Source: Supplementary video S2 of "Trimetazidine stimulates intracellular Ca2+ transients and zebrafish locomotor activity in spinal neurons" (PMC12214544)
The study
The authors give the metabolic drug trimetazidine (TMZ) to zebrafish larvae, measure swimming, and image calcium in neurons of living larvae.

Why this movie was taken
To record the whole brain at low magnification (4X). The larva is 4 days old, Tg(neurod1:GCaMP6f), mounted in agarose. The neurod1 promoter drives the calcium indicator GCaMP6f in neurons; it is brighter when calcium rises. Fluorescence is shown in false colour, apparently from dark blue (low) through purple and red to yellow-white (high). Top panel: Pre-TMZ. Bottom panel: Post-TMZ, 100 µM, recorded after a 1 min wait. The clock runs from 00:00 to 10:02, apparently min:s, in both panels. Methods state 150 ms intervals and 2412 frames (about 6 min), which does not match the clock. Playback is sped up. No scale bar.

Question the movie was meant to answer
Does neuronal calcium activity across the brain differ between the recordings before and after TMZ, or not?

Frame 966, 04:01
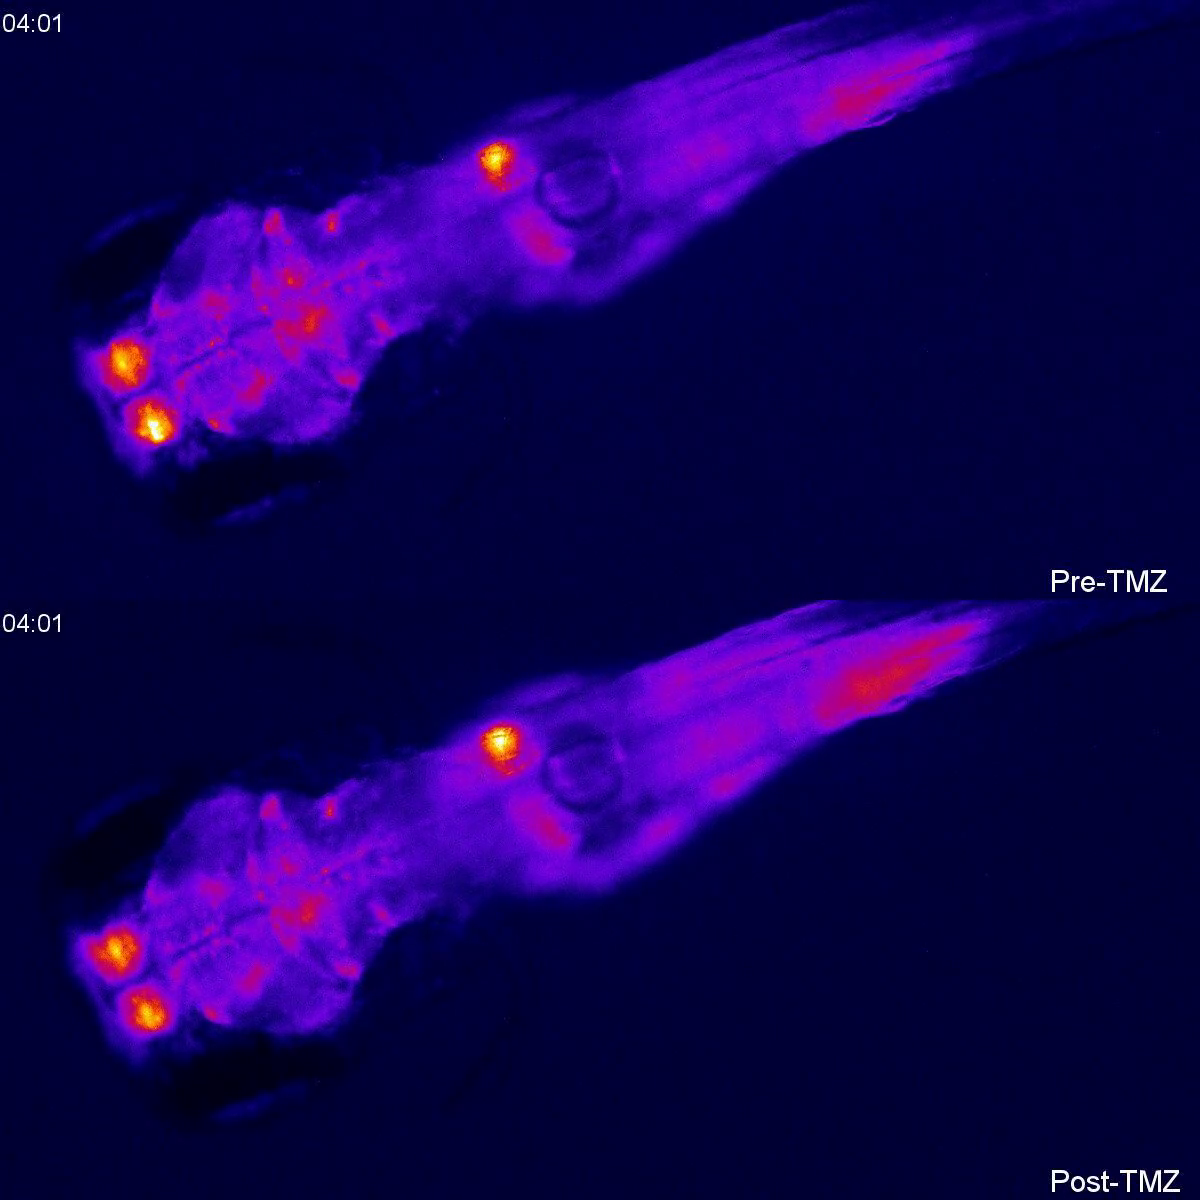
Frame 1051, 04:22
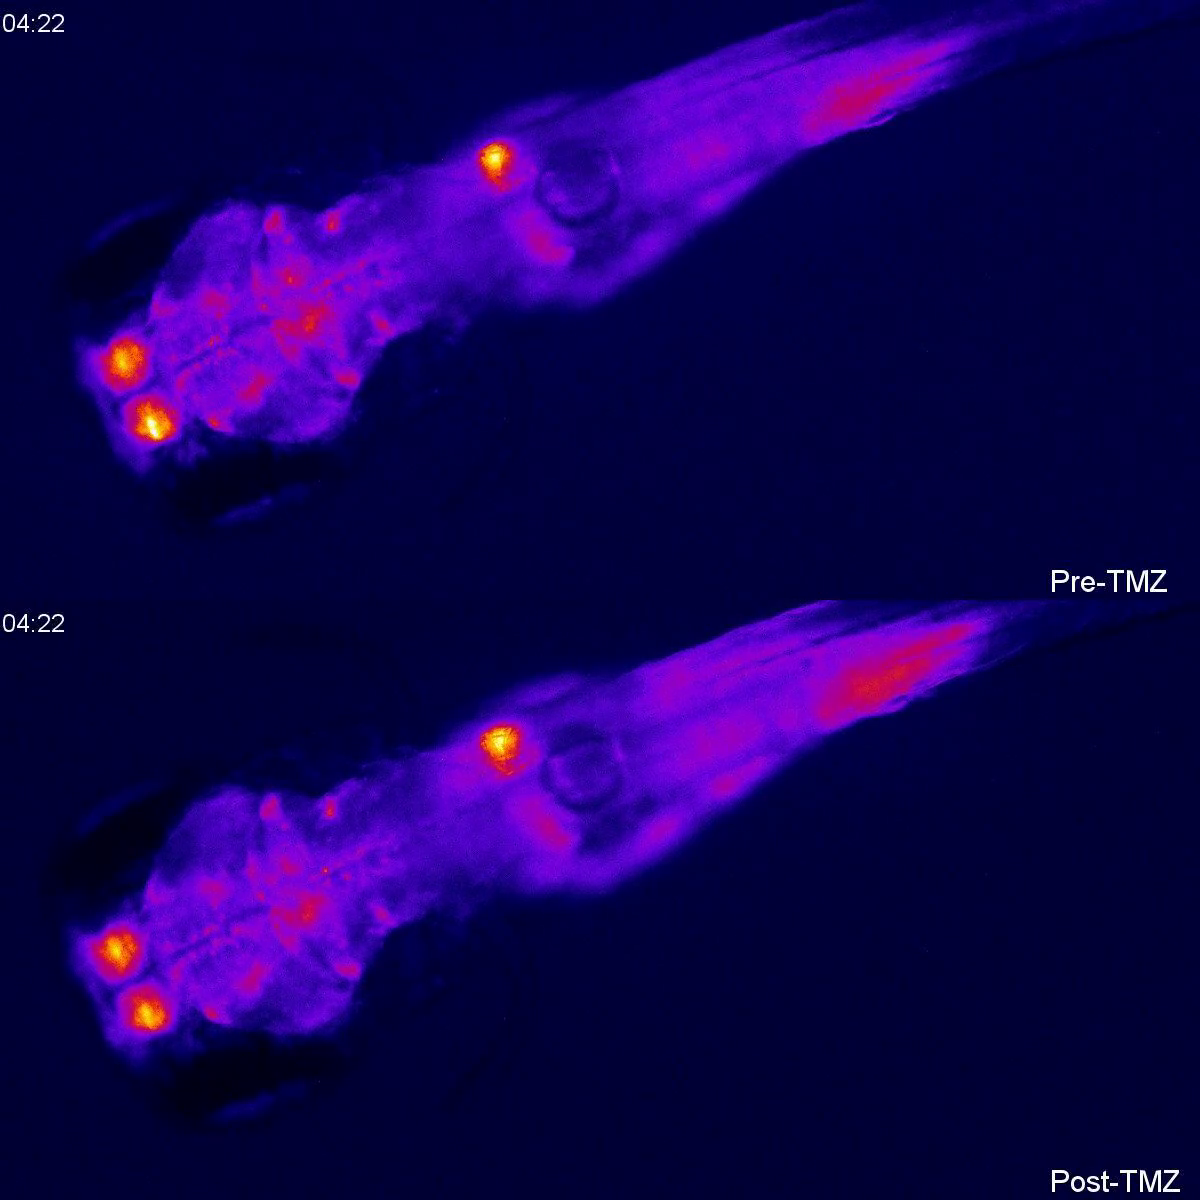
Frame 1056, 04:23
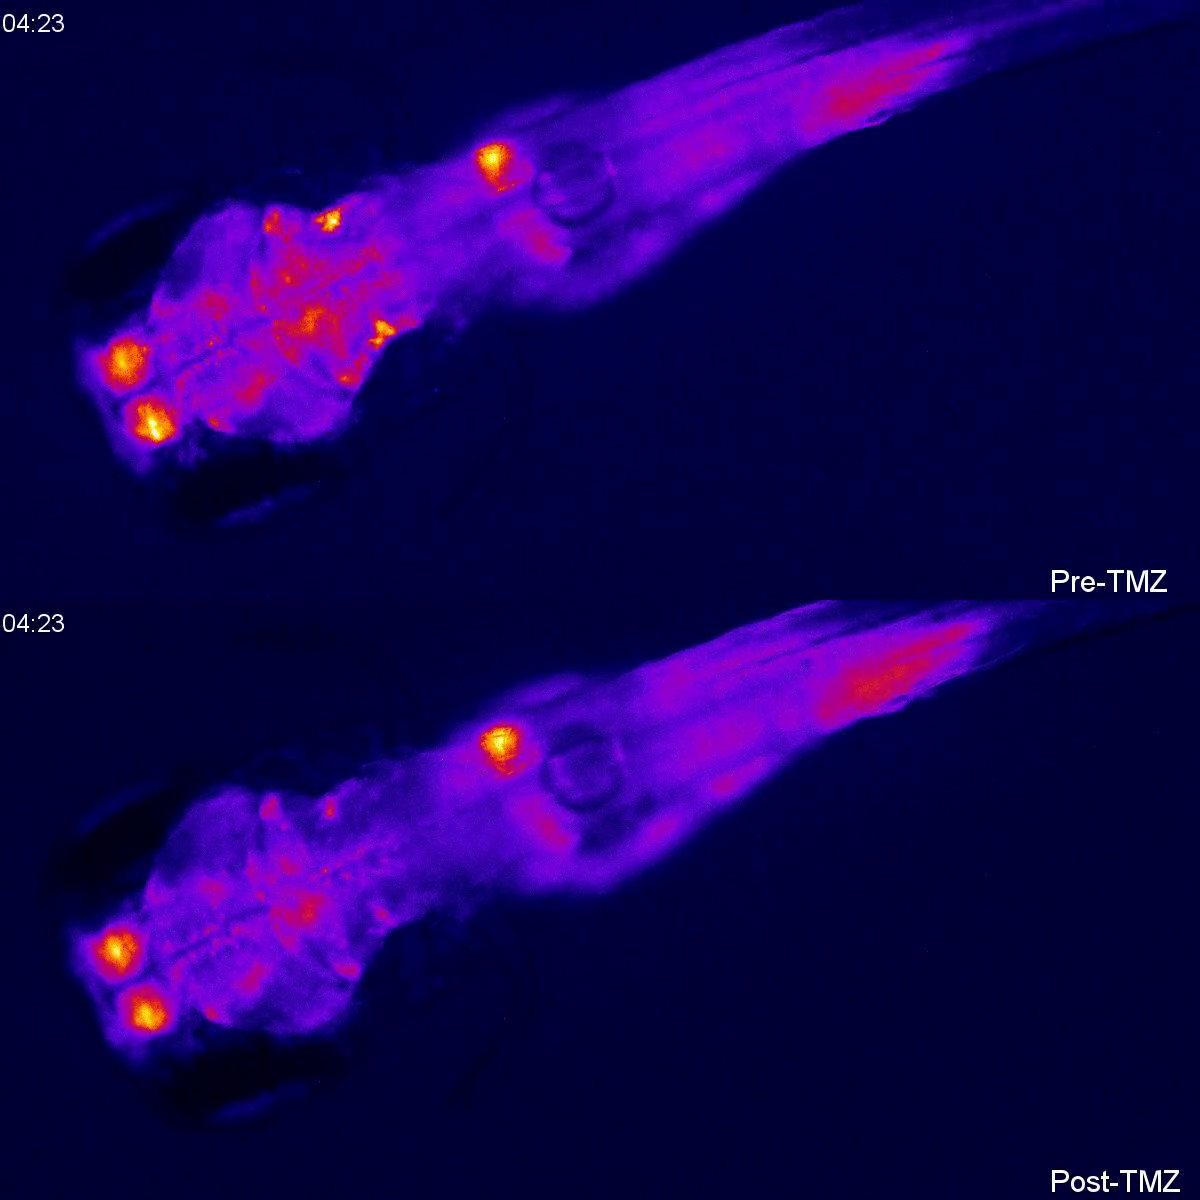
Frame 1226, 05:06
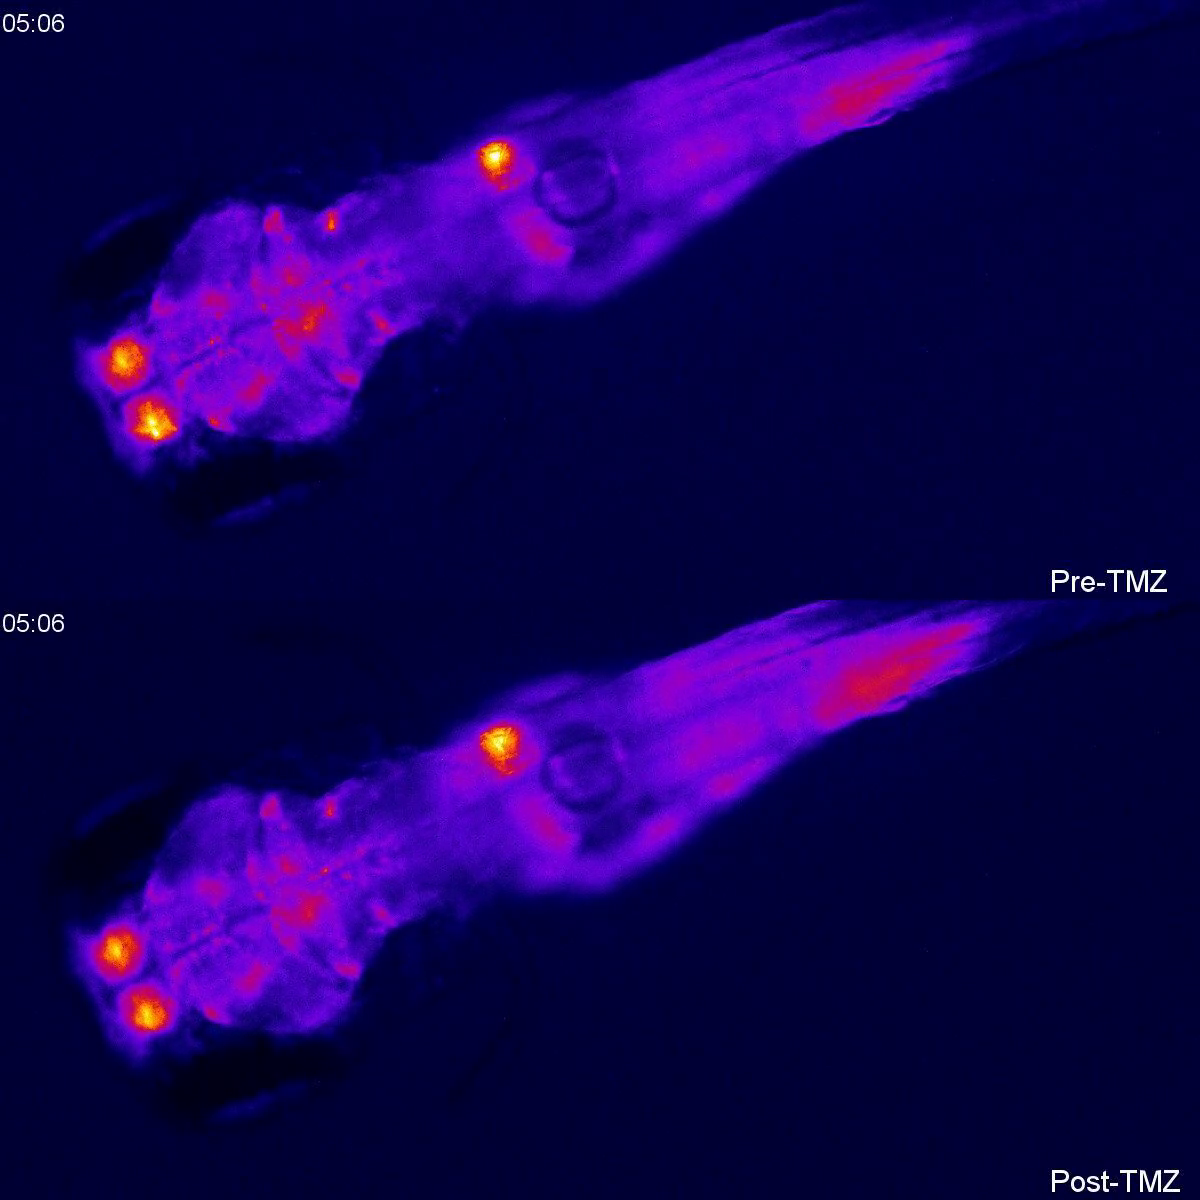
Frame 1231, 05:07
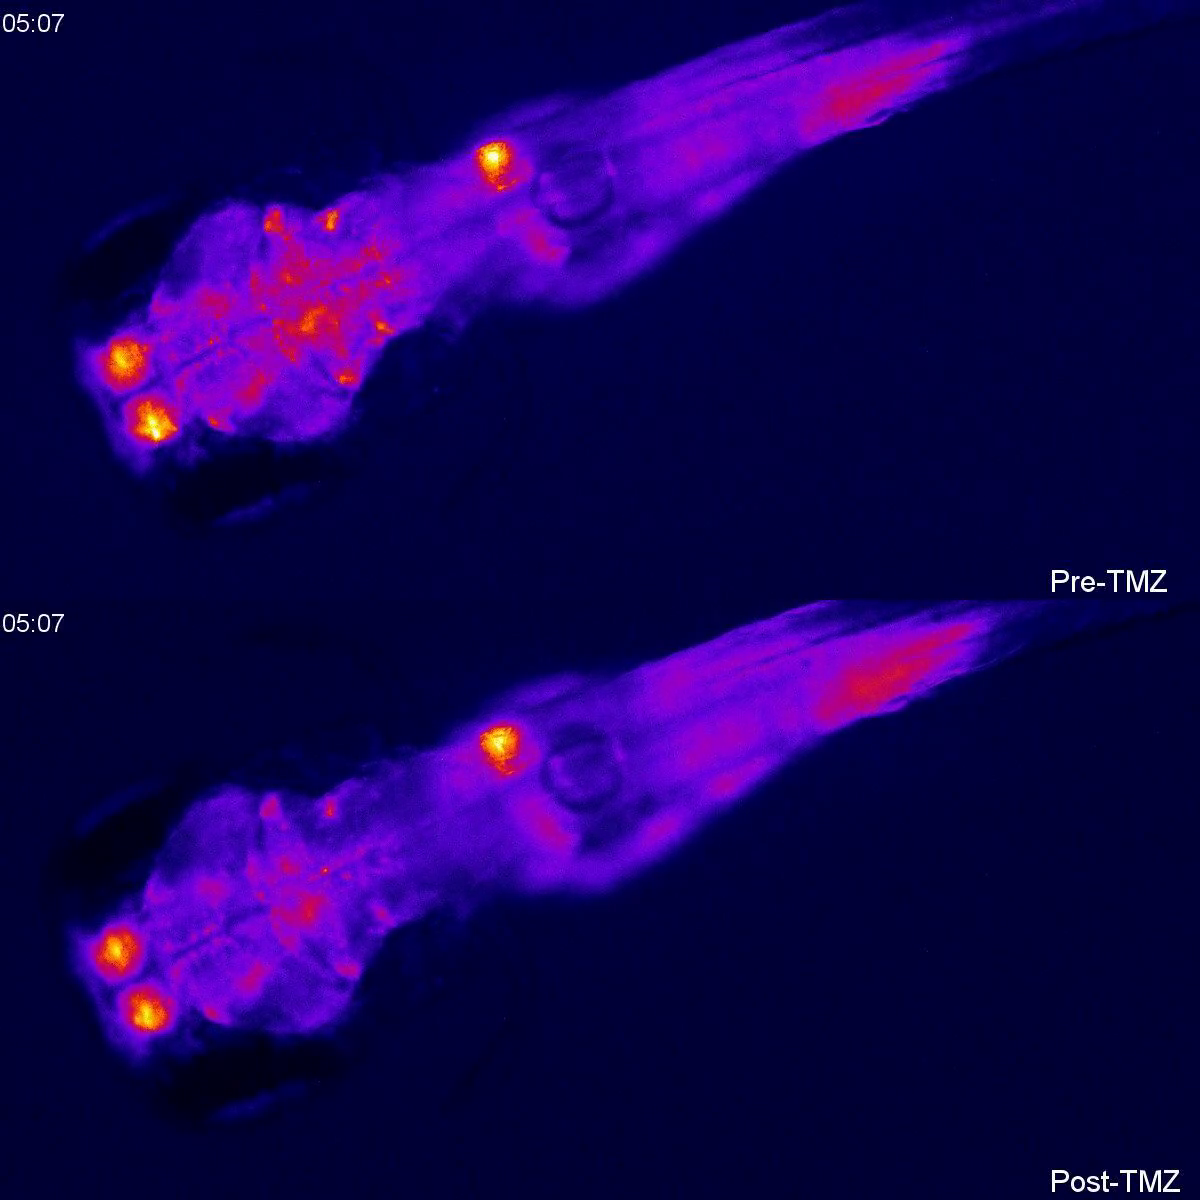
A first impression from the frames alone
Rear ganglion-like spots stay raised for up to half a minute after a burst that the hindbrain clears in about eight seconds. Frames: at 04:23 both rear spots nearly double, are still about 20-25% up at 04:31 and 10-20% up at 04:42, and reach rest only around 04:57; the hindbrain is near rest by 04:31. A slow rear tail also follows 01:07. Established: GCaMP6f decays much faster than this after brief firing. Inference: sustained afferent firing, a very large calcium load, or slow clearance in these cells. If they are posterior lateral line or vagal neurons, they may keep a trace of the movement, or gut and water motion may have continued. Identity is unverified.

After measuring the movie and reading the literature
Clusters behind the ears stay bright after bursts
In one untreated zebrafish larva, paired clusters behind the ears, possibly sensory ganglia, kept a raised calcium signal after some brain-wide bursts, for about half a minute in the strongest case, but the cause was not tested.

What cannot be answered comes first. The cause of the tail and the identity of the clusters are untested: this needs paralysis, hair-cell ablation, ganglion markers and electrical recording. The one indirect test available, a search for renewed activity during the tail, found bilateral re-steps in only 1 of 5 tails.

What is seen is a local slow decay. At 04:23 both rear spots double, hold 0.27 and 0.15 at 15 s, and return to rest at about 34-35 s. No pixel saturates, and subtraction of surrounding tissue leaves the tail. Across five bursts, the top spot kept more of its peak at 5 s than the front pair, caudal and central hindbrain in 5 of 5, and than medial hindbrain in 4 of 5. The bottom spot did so in 5, 4, 4 and 3 of 5. Amplitude does not explain 01:07, where matched peaks diverge.

The first reader's contrast is too sharp. Central hindbrain also stays slightly raised for about 34 s after 04:23, and at 05:07 and 08:50 some hindbrain areas outlast rear spots. A clear half-minute tail belongs to one of five bursts.

The 40X movie S3 partly repeats it. The left cluster was slower than hindbrain at 5 s in 14 of 16 pre-TMZ events and the right in 11 of 16; amplitude-matched, 3 of 4 and 5 of 6. Only 2 of 16 events per cluster kept over 10% at 15 s. Among cell-sized sites, 11 of 14 in the clusters, including all 7 on the right, kept more at 1.25 and 5 s than all 14 hindbrain sites; three on the left did not.

Two causes remain about equally likely. Renewed input is favoured by the paired re-steps at 5 and 11 s after 06:28, and by unequal top-spot tails after equal peaks. Load-dependent clearance is favoured by the smooth 04:23 tail and by the bottom-spot correlation of tail with peak, rho 0.9, five events. All five pre-TMZ bursts came with displacement, but response size does not follow it, and rear transients also occurred after TMZ without large displacement. Movement as driver is therefore only a suggestion.

The paper pools these clusters into whole-region traces and marks lateral patches as Mauthner cells. The nearest opened work, PMC9246366, reports afferent recovery to pre-swim rate in paralysed fish. New here is one larva's slow tail, with a shorter form in S3.

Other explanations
Slow clearance after a large load, about 40% as main cause. For: bottom-spot correlation, smooth longest tail after the largest peak. Against: unequal top-spot tails at equal peak; 01:07 tail long at 0.4.
Amplitude alone (larger signal takes longer to reach rest), about 10%. For: peak of 1.08 in the named event. Against: at 01:07 matched peaks diverge; normalised decay slower in most comparisons.
Focus or position shift, about 3%. Against: displacement falls to about 0.1 px within 4 s; tail is bilateral, confined to spots, survives registration.
Scattered hindbrain light, about 4%. Against: ring subtraction at 01:07 and 04:23. For: it dominates weak events.
Display scaling, saturation or splicing, about 3%. Against: checks. Display linearity unverified.
Identity other than sensory ganglion, about 25%, separate from kinetics; the authors' Fig 4A arrows call apparently the same patches Mauthner cells.

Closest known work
Nearest: PMC9246366, passages opened: in paralysed surface fish, posterior lateral line afferent spike rate falls during swimming and returns to the pre-swim rate. Same cell class only if identity holds. Left as new: a slow somatic calcium tail after bursts in an unparalysed larva, clear to half a minute in one event.
PMC6947483, passages opened: efferent suppression in fictive swimming, release recovers in about 100 ms; also paralysed.
PMC11839093, passages opened: lateral line ganglion imaging with neuromast stimulation; no such tail in passages read.
PMC7612133, passages opened: postsynaptic calcium responses recover from adaptation more slowly than glutamate release; terminals, imposed stimuli.
PMC5912907, passages opened: chemically evoked trigeminal responses.
PMC6134141, opened by word search, no match.
PMC10790314, abstract only: mouse vagal ganglia.

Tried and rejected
Drift, saturation, repeated frames and haze do not explain the named tail. General re-stepping was tested and not found: bilateral re-steps in 1 of 5 tails. Tail or response scaling with displacement is not supported: displacement largest at 08:50 with short top tail, smallest at 04:23 with the largest response; motion is undersampled. A uniformly slow indicator in these cells is disfavoured by small fast events, but those were small loads, perhaps other cells. Post-TMZ S2 tails too weak to time. Midline and cerebellar normalised S3 values discarded for tiny peaks. My earlier '60% continued activity' was lowered after a check.

